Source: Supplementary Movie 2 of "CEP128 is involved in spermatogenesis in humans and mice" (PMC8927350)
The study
The authors found a missense variant of CEP128, a gene for a centrosomal protein, in two brothers with primary infertility. They used CRISPR-Cas9 to make mice that lack Cep128 (knock-out, KO) and mice that carry the matching variant (knock-in, KI), and examined testes, sperm and cilia.

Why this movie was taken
It is part of the examination of sperm quality, alongside computer-assisted sperm analysis. Sperm from the epididymis of homozygous Cep128 KO male mice were loaded onto a chamber slide and recorded under a phase-contrast microscope. Companion movies show wild-type, homozygous KI and heterozygous KI sperm. It is a single greyscale panel with no fluorescent marker: brightness comes from phase contrast and does not report any protein. A normal sperm has a head, a neck and a tail (flagellum). The file has 297 frames; no clock or scale bar is visible in the first and last frames, and the frame interval and scale are not stated.

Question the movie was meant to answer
What are the movement, shape and number of epididymal sperm from males without Cep128?

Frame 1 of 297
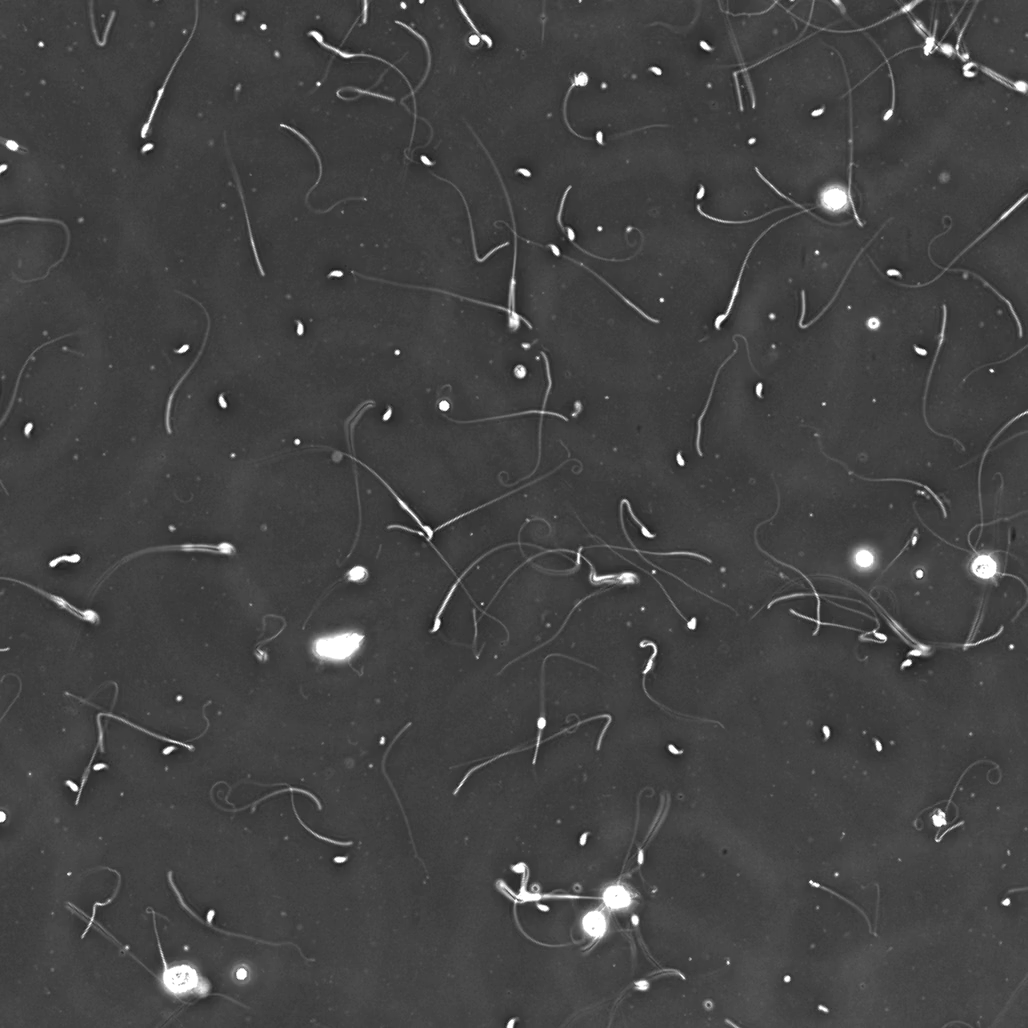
Mature mouse sperm are built from a hook-shaped head carrying the DNA, a neck that couples it to the tail, and a flagellum whose thicker midpiece holds the mitochondria. In normal sperm, dynein motors slide the axoneme's microtubules to make the bending waves that drive swimming, and the neck, assembled around the centrioles, passes that thrust to the head. Cep128 is known from other cells as a component of the mother centriole's subdistal appendages, so its loss could plausibly disturb how the tail is built on its centriole or how it is anchored to the head. The movie tests whether sperm made without it keep their form and can move.

Many of these sperm have already come apart: small comma-shaped heads lie free with no tail, and numerous flagella end without a visible head. Among those still joined, several are sharply folded or hairpinned close to the head, and other tails are kinked or coiled. Bright round bodies, probably shed immature germ cells or other cells, lie among them, some with flagella stuck to them. Breakage during handling could add to the separation, so the wild-type companion matters. One frame cannot show motility, nor can it establish a low count without that comparison.

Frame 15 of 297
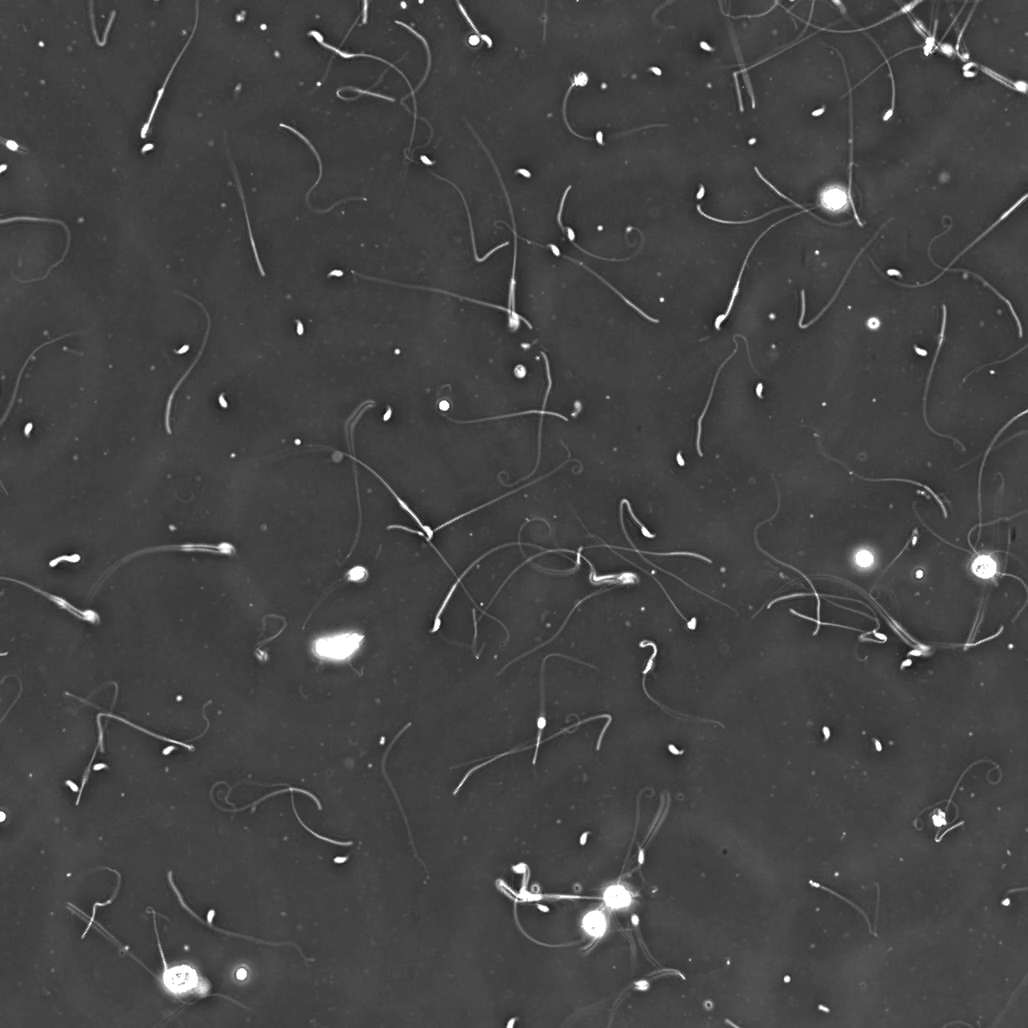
At least two flagella are still beating among these Cep128-null sperm, while nearly all the others are immotile. In the clump stuck to the round cells, a folded arm swings in toward a hooked piece by about frame 5 and is back outward by about frame 11, and the junction at its base dips onto a small free head and lifts again. A fine tail beside the stiff shaft carries a bend away from the junction toward the round cells during that swing. A wave moving along the tail points to dynein sliding microtubules, using ATP. The neighbouring free head stays still, so fluid drift is an unlikely cause.

A second flagellum, whose base lies outside the field, sweeps in and out at the field's edge, its free end changing from an S to an arc and back. So loss of Cep128 does not abolish axonemal motor activity in every sperm.

The remaining sperm, free heads and bare tails keep their places and curves. Their stillness could reflect badly built axonemes, lack of energy or cell death, which phase contrast cannot separate.

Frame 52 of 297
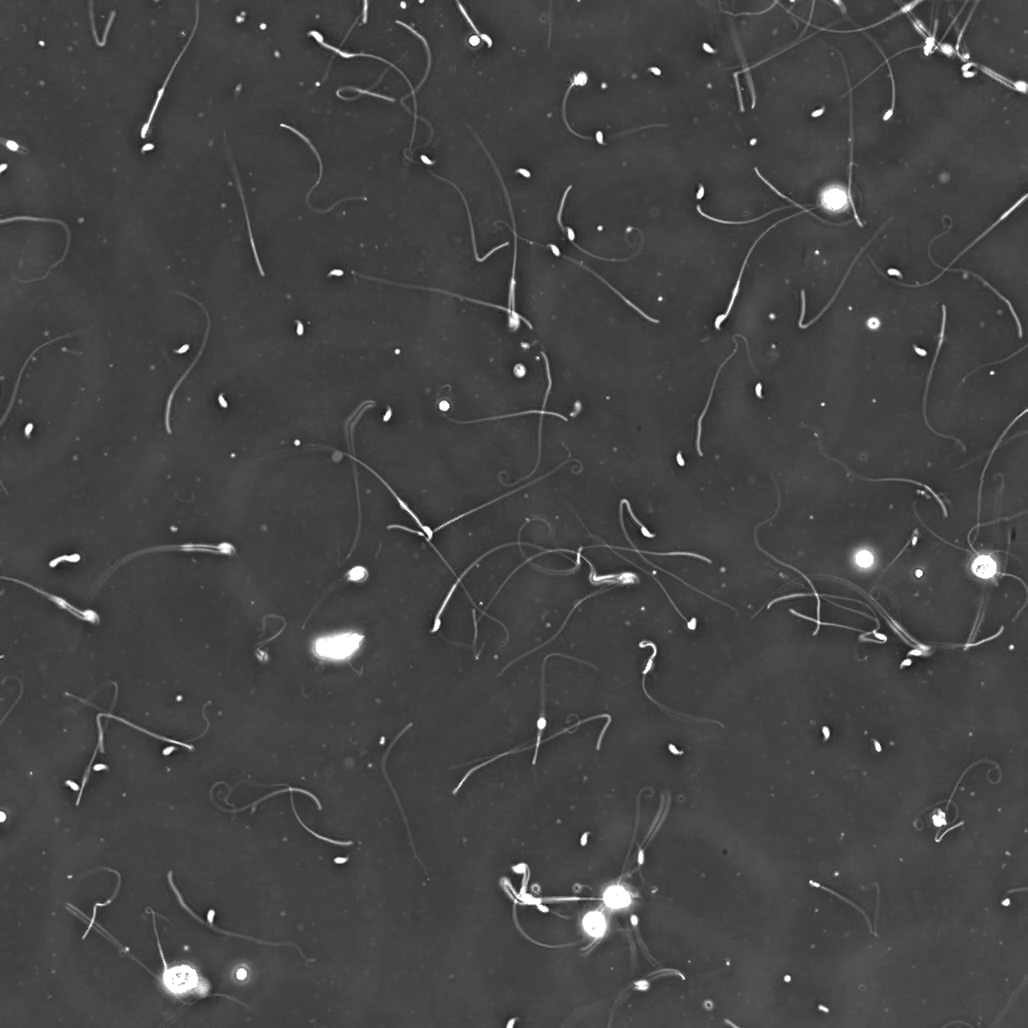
The clump by the round cells is rocking to and fro on a live, beating flagellum. Its folded arm swings in toward the hooked piece four times, at about frames 20, 32, 43 and 52, so successive strokes come roughly 8 to 12 frames apart. With each inward stroke the junction and near end of the shaft dip onto the small head beside them, and a bend then runs along the fine tail from the junction toward the round cells. The hooked piece and that free head hardly move, so an internal, reversing force fits better than a current. The folded, tethered tail probably spends its dynein work flexing its attachments instead of making progress. The frame interval is unknown, so the beat rate cannot be given in seconds.

The second flagellum at the field's edge also keeps bending and changing shape, without entering the field. Near another round cell, a long tail very slowly straightens; that could be passive loading or drift.

Elsewhere, separated heads, bare flagella and joined sperm hold their places and curves. Motor activity therefore survives in very few of these Cep128-null sperm, with no visible swimming.

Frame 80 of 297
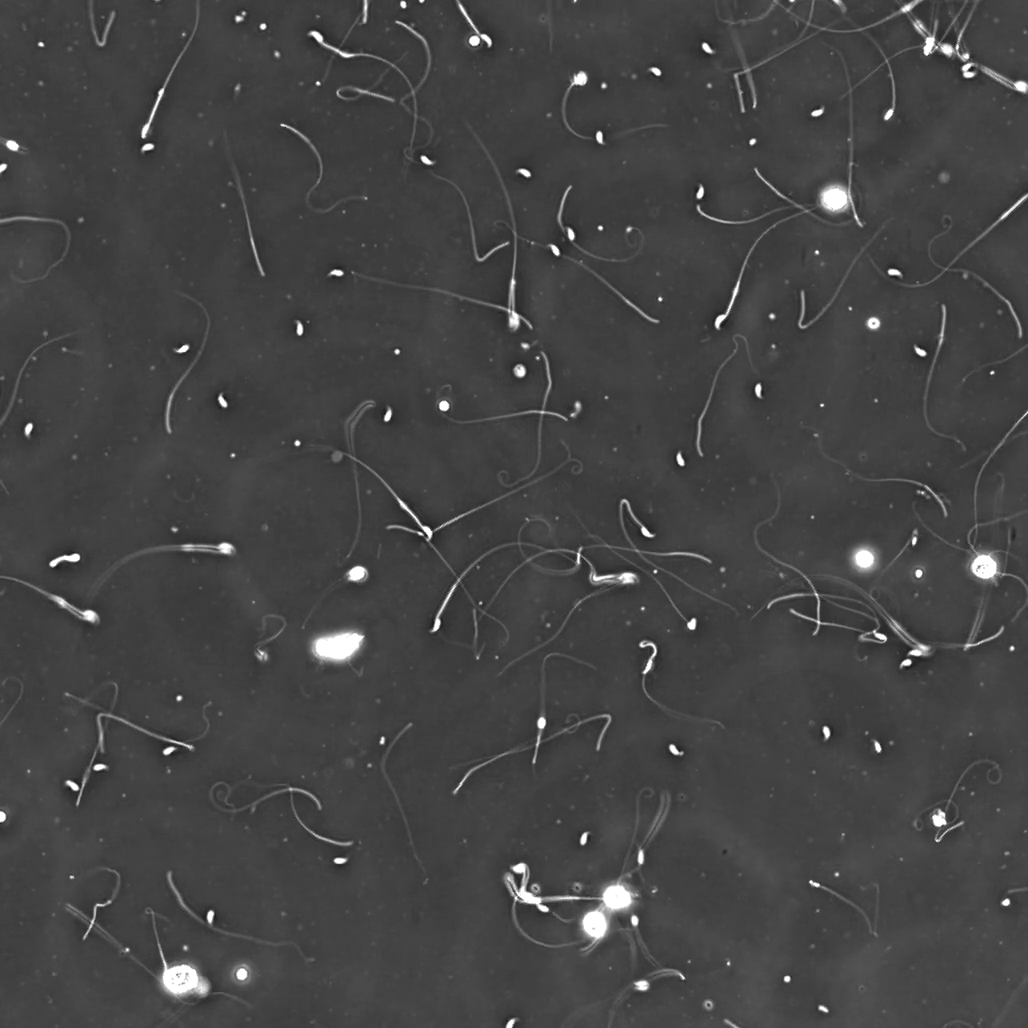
The trapped flagellum is still working: the folded arm swings in toward the hooked piece at about frames 60, 69 and 79, and at the end it lies closer to that piece than before. Strokes now follow one another every 8 to 10 frames. The fine tail beside the small head has changed from a smooth arc to a shallow S, because each stroke sends a bend along it toward the round cells. A change of curvature within the tail itself points to active axonemal bending. The long looped tail shifts only slightly near the junction and otherwise keeps its arc, so it is probably being tugged passively.

The rocking shows no decline and moves the clump nowhere, as expected if dyneins still have ATP but the tail is folded and tethered. The flagellum at the field's edge also sweeps through several shapes, then passes out of view by the end. The other Cep128-null heads, bare tails and joined sperm hold their positions and curves, so their immotility now looks sustained, though its cause remains unresolved.

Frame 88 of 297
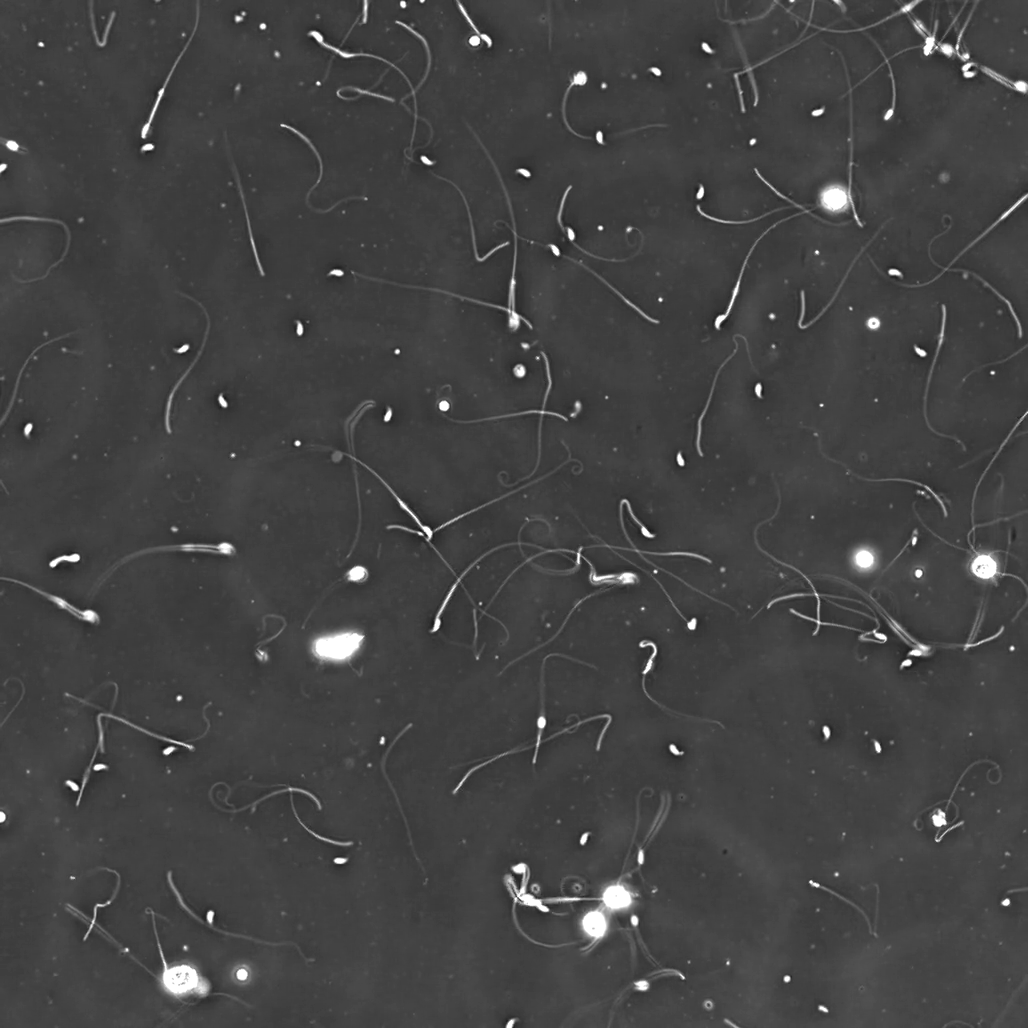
The trapped flagellum goes through about one more rocking cycle. The folded arm swings away from the hooked piece as the junction lifts clear of the small head, then returns while the junction dips to press against that head. These closely spaced moments suggest that one out-and-back swing takes fewer than about ten frames, though the unknown frame interval prevents conversion to a beat frequency.

The fine tail beside the small head flattens from its shallow S, and a faint loop appears across the shaft late in the interval. The loop is probably the thin distal flagellum coming back into focus, which would suggest out-of-plane bending, but an optical halo around the small particle there is also possible. Repeated reversal fits cycling dynein activity with the thrust absorbed by the clump.

The second beating flagellum stays out of view beyond the field's edge. The other Cep128-null sperm, free heads and tails again show no beating or progress.

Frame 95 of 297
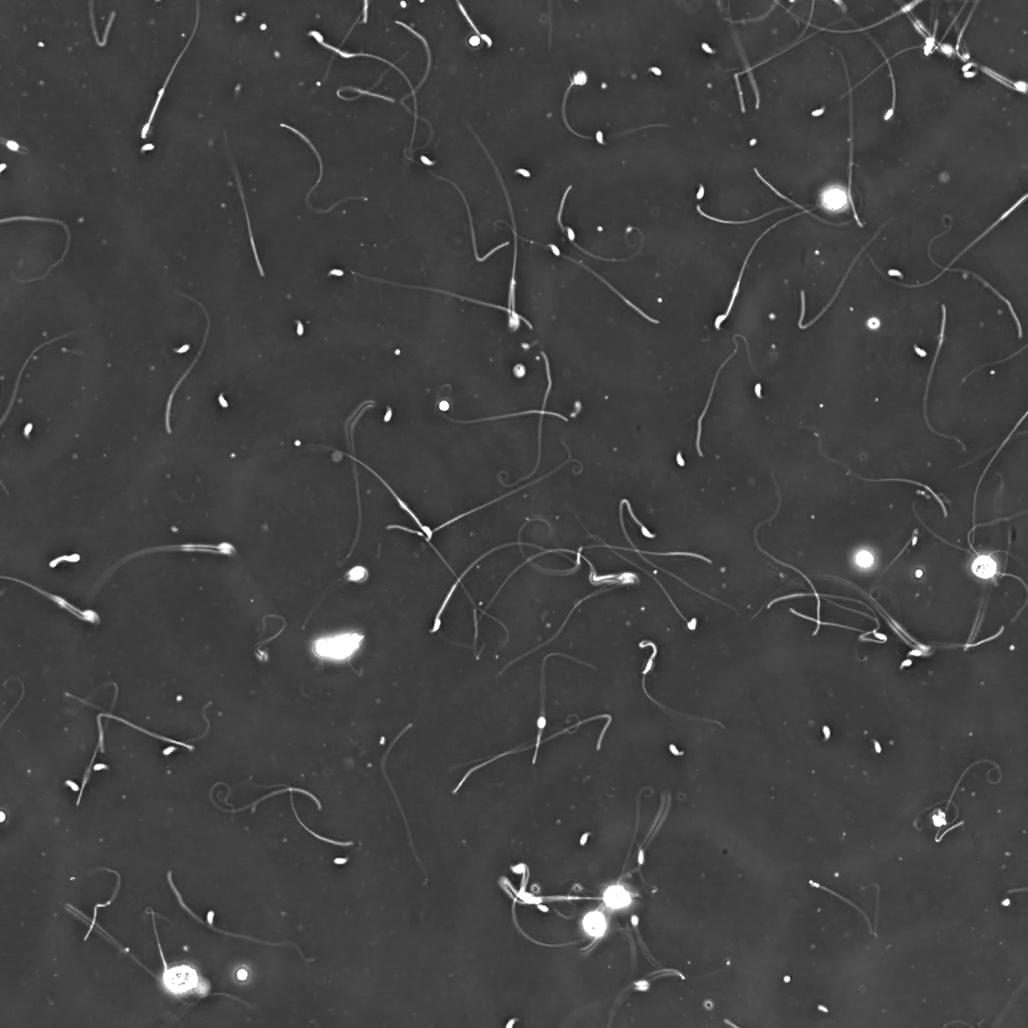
The trapped flagellum drives its folded arm outward again, but this stroke is weak and incomplete. The arm moves away from the hooked piece within about four frames while the junction lifts off the small head; by frame 95 the arm has drifted slightly back and the junction has dipped again to just above that head. The arm's return is only a small fraction of the previous inward swing. The dyneins thus probably keep cycling while the folded tail bends less in some beats, so stroke size varies as well as timing. The small head barely moves, so it is probably a neighbour the junction presses on rather than part of the moving unit.

The fine tail beside the small head now slopes away from it, and the broad loop across the shaft has shrunk to a faint arc with a bright crossing point on the shaft. The nearby ringed particle stays in place, so a moving distal flagellum explains the loop better than a halo, which favours active bending.

The flagellum at the field's edge swings back into view late in the interval. The other Cep128-null sperm, free heads and tails remain still.

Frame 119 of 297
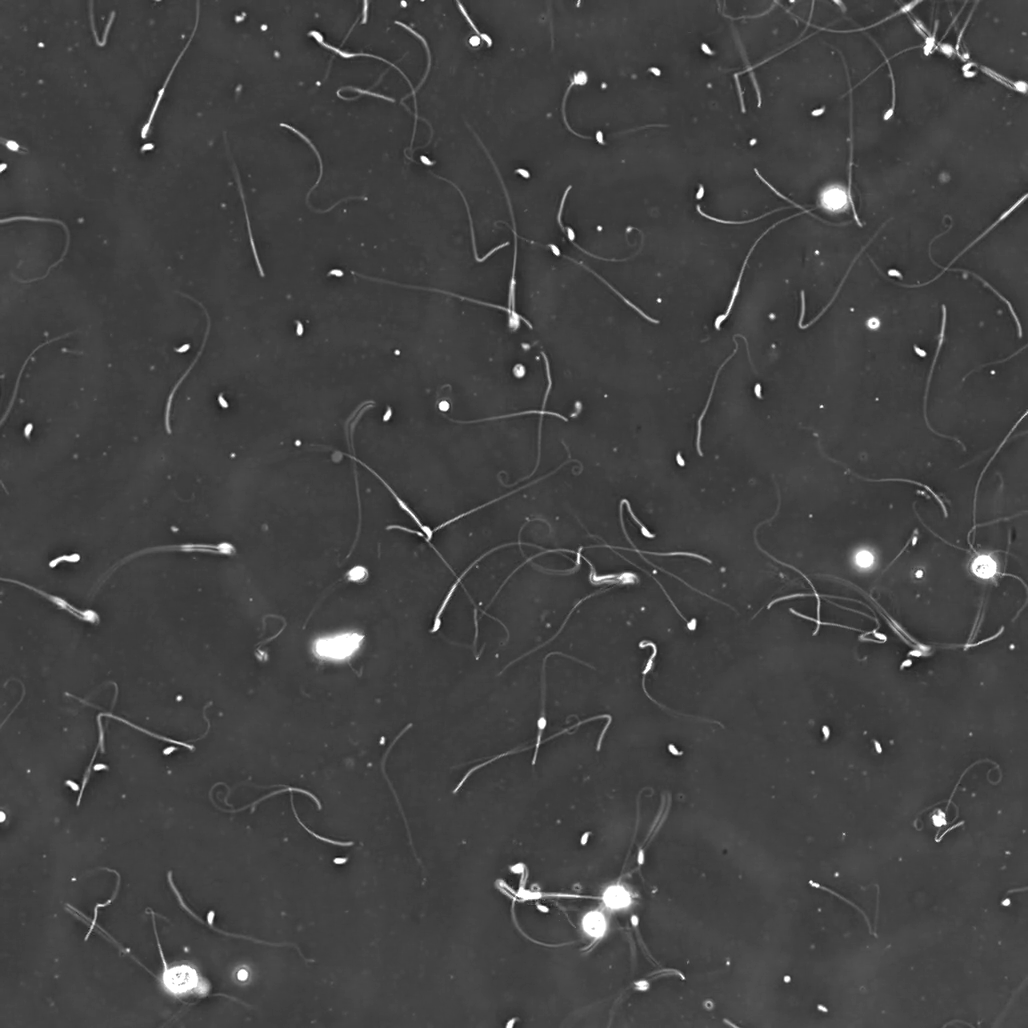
The trapped flagellum is still beating and makes two inward strokes, at about frames 103 and 114, opening outward after each. Both times the junction dips onto the small head and then lifts, and the strokes are about twelve frames apart, slower than the eight to ten frames seen earlier. At the end the arm lies farther from the hooked piece than before, and the junction and shaft have lifted to open a wider gap above the small head.

The arm's end is now sharper, and two parallel limbs swing as one. A tight hairpin in the tail would look like this, although a single thick midpiece slightly out of focus could also appear doubled. The fine tail beside the small head now runs longer and more steeply away from the shaft, as expected when the bend has travelled along it toward the round cells.

The rocking shows no clear weakening, so ATP supply probably persists. The flagellum at the field's edge also loops and straightens. The other Cep128-null sperm, free heads and tails stay motionless.

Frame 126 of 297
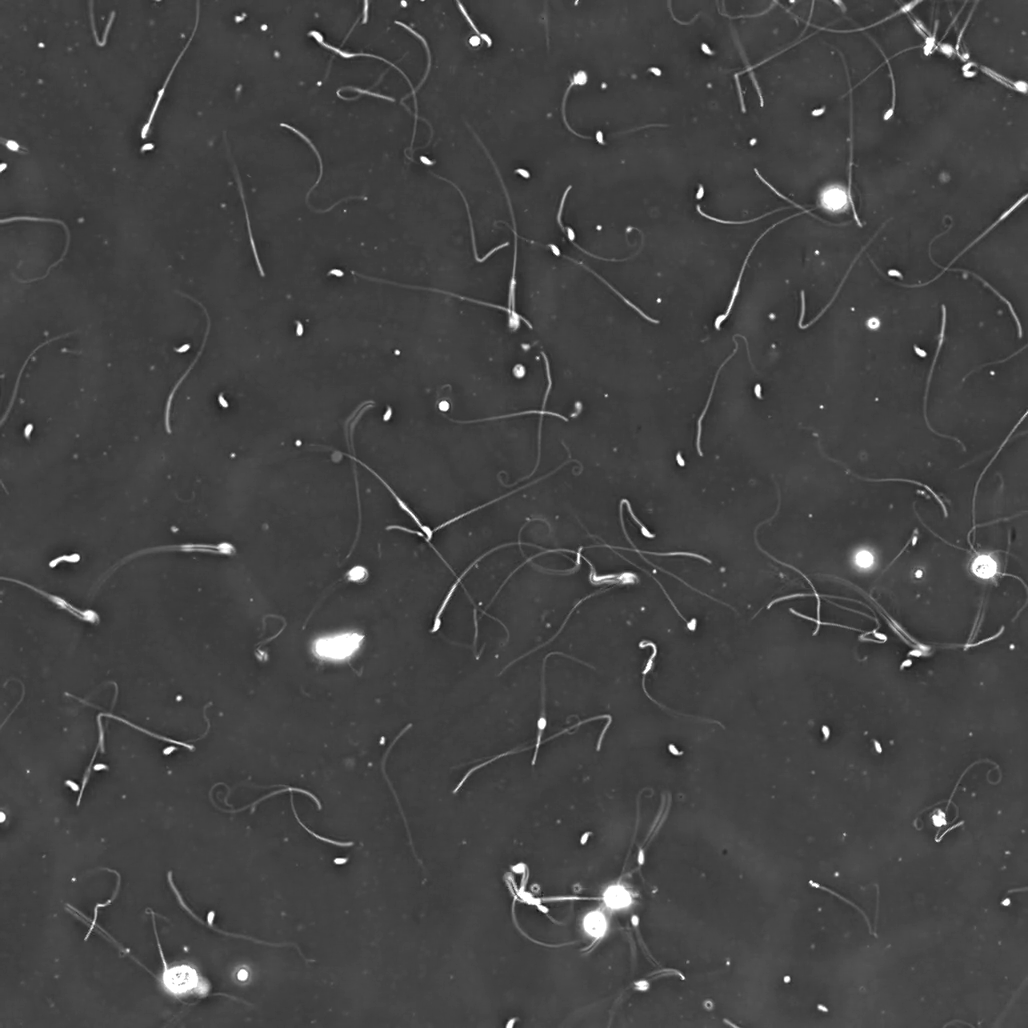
The trapped flagellum makes an inward stroke after a short hold. Its folded arm stays outward for most of the interval, then swings toward the hooked piece over the last few frames, about twelve frames after the previous inward stroke.

The arm and junction turn together like a rocker: as the arm comes in, the junction tips down to touch the small head and now meets the shaft at an angle instead of running in line with it. The hooked piece hardly moves, so the pivot is probably near its base. The arm's tip also blurs, suggesting a component of motion out of the focal plane.

The fine tail now runs on from the tipped junction, past the small head, and curves back toward the shaft, with its far part faint. Its reshaping during the stroke suggests it is the free end of the same flagellum, still bent by dynein, although overlap prevents tracing it.

The flagellum at the field's edge is bending too. The other Cep128-null sperm, free heads and tails remain still.

